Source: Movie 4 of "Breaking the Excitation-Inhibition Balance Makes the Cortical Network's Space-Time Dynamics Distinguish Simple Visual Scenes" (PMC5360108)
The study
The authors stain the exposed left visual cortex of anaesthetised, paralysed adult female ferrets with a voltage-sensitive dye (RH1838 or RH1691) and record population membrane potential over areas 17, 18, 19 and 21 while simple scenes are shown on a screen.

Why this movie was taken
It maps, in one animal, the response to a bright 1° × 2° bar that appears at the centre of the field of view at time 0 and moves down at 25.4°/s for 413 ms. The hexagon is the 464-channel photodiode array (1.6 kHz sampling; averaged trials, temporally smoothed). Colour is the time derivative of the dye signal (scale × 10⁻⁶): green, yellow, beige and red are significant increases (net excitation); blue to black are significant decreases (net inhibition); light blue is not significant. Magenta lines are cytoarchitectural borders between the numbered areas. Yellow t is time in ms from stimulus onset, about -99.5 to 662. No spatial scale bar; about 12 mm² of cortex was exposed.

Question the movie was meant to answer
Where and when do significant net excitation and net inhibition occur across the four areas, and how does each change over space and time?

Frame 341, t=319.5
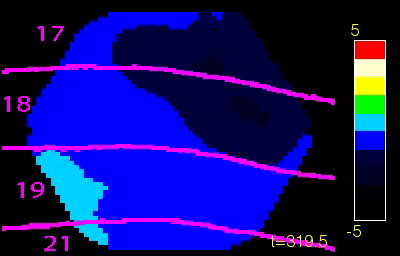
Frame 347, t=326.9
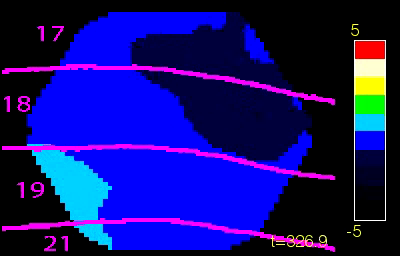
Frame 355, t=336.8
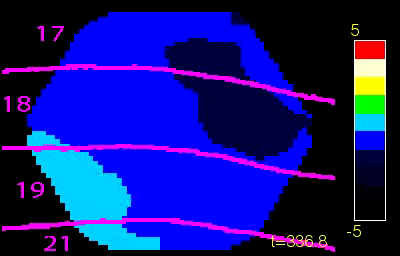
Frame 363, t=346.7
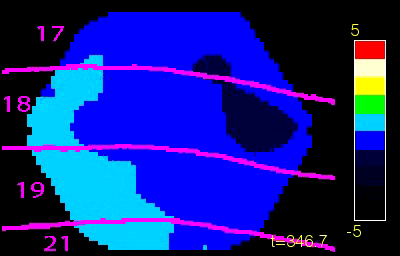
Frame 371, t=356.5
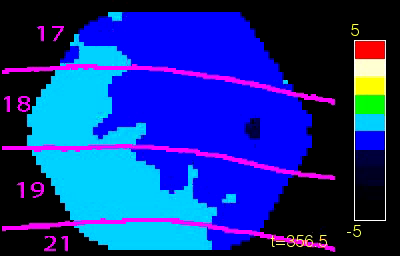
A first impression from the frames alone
A second net excitation begins before the bar disappears and avoids the first responding focus. Seen (timings from the notes; the contact sheets skip frames 390-476): after the first decline fades (one spot left at 378.7 ms, frame 389), populations rise weakly from about 386 ms in area 21, 396 ms in areas 17 and 19, and 398 ms in area 18. The rise covers about 62% of cortex near 418 ms and lasts to about 463 ms. Established: an offset at 413 ms cannot act backward in time. Inference: because it starts in the highest recorded area and leaves out the area 18 focus, the order fits feedback from 21/19, or a rebound from which the focus is still held back. It could also be the bar's drive returning once inhibition fades, but the expected medial course does not match the places that rise. Temporal smoothing could advance the apparent start by a few ms, but probably not by the 27 ms plus conduction delay needed for an offset response.

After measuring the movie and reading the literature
Weak cortex-wide second rise that spares first focus
In one averaged recording from one ferret, a weak second rise in membrane voltage began about 386 ms after a moving bar appeared, came to cover over half the recorded cortex and missed the spot that responded first; it was absent in the one matching movie with an upward bar, the authors already plot a matching rise, and its cause (rebound or leftover slow fluctuation) is untested.

When a bar appears and moves down, the four visual areas are first net-excited, then net-inhibited. The question was a second, weak excitation near 400 ms. No blank, single-trial, unsmoothed or duration-varied data are available, so its cause is untested; and in the one matching movie, the upward bar, it is absent (0 of 1).

In this single averaged record the event is there. Excitation is absent until 386 ms, when area 21 turns green; areas 17 and 19 follow in one frame at 396 ms and area 18 at 398 ms. Coverage peaks at 62% at 418 ms and ends near 462 ms, never above the lowest excited colour. The area 18 focus of the first response takes almost no part (0.2% of its pixels, against 47% of the rest of area 18), but the strong first-response zone in 19/21 takes part almost fully (99.4%).

Is it an answer to the bar vanishing at 413 ms? The early start does not settle this: the published filter (sigma 40 ms) can, in a simple model, bring an offset onset forward to 383 ms. The peak argues against it: the model puts an offset peak at 468 ms and this movie's own onset response predicts later still, against about 420 ms seen. Earlier ferret work also finds a negative derivative first after offset.

Is it feedback? Area 21 leads by 10 ms, but 17 starts in separate patches together with 19 and peaks before it; no front is seen crossing 19 and 18. The sparing could be simple addition: that focus leaves inhibition last, and the 320-360 ms inhibition map resembles the second wave (r = 0.51). But the peak-inhibition map does not (r = 0.10), nor does the first excitation (r = 0.08), and release time predicts onset only weakly (rho = 0.15). So a rebound scaled to inhibition is not shown.

Is it caused by the bar at all? Movie 7 shows 'significant' inhibition over 65% of cortex by about 20 ms, beginning at stimulus onset and deepest in 19/21, in 1 of 4 derivative movies. Low-level changes of this extent may thus arise without the stimulus. I put a neural rebound or slow swing at about 45% and residual fluctuation at about 40%.

The authors already plot what is very probably this wave (Figure 6A) and say that second excitations vary between animals. What the passages read leave out is the area order and the spared focus. Figures 2, 5, 7 and 8 were not opened.

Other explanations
1. Residual fluctuation not caused by the bar (spontaneous, cardiac or other physiological noise), about 40%. For: 8-12 trials averaged, stimulus ECG-synchronised, blank subtracted. In 1 of 4 derivative movies (Movie 7) 'significant' inhibition starts at -0.9 ms, reaches 65% of cortex at about 19-24 ms and is deepest in areas 19/21; smaller blue patches (3-6%) precede the response in the main movie and Movie 6. So a low-level swing over 60% of cortex can pass the display test without an evident visual cause. Against: Movie 5 shows at most 1% inhibition before response onset; smoothing could advance a true early inhibition in Movie 7, though excitation follows it; possibly another animal. Cardiac origin untested.
2. Feedback from 21/19, about 7%, untested (needs laminar recording or silencing). For: 21 leads by 10 ms. Against: 17 starts as separate patches in the same frame as 19 and peaks 15 ms earlier; no front seen crossing 19 to 18.
3. Offset response, about 3%. The onset does not exclude it: in my assumed-kernel model with sigma = 40 ms an offset response equal to the onset response crosses threshold at 383 ms, at 0.4 amplitude at 404 ms. The peak argues against it: modelled 468 ms; this movie's own onset response (centroid 101 ms) predicts about 514 ms; seen 422 ms. The authors say moving bars had no OFF response, but Figure 1B ends near 400 ms, before offset.
4. Returning drive from the moving bar, about 5%. Against: widespread, weak, spares the right side, not a moving focus.

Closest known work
Nearest: PMC5360108 (source, opened): Fig 6A plots a second NEX in this condition and the text names second NEX as variable. Left as new: only the description of order and of the spared area 18 focus, from 1 record.
PMC3691547 (opened, passages read): same ferret series and dye; 19/21-to-17/18 back-propagation at 115-160 ms and a dV/dt rebound around two-bar occlusion. Same: areas, method, rebound and feedback ideas. Differs: stimulus and time; no focus-sparing wide rise in the passages read.
PMC2441438 (opened, passages read): stationary squares in ferret; offset first gives a negative dV/dt at 28-33 ms. Bears on the offset rival.
PMC9376099 (opened, passages read): awake mouse 3-6 Hz visually evoked feedback waves. Similar slow rhythm; species, state and method differ.
PMC4537103 (abstract opening in search results only; opening failed): V1 rebound depolarisation in awake mice; a lead, not a test.
PMC4408844 (opened, one passage): only a general remark on haemodynamic components of optical signals.

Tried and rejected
- Onset before 413 ms as proof against an offset response: rejected; the sigma = 40 ms filter can advance onset that far.
- 'Avoids the first responding focus' as a general rule: rejected; 1 of 2 foci spared.
- Rebound scaled to the preceding inhibition: not supported (r = 0.10 with the 200-270 ms map).
- Repeat in Movies 6 and 7: rejected; bar crosses the centre then, maps differ.
- First border tracing left area 19 empty; redone in a check. The level-4 maximum in a check was edge pixels, gone after erosion.
- Searches for heartbeat artefact in dye imaging and for Onat's dV/dt work gave nothing usable.

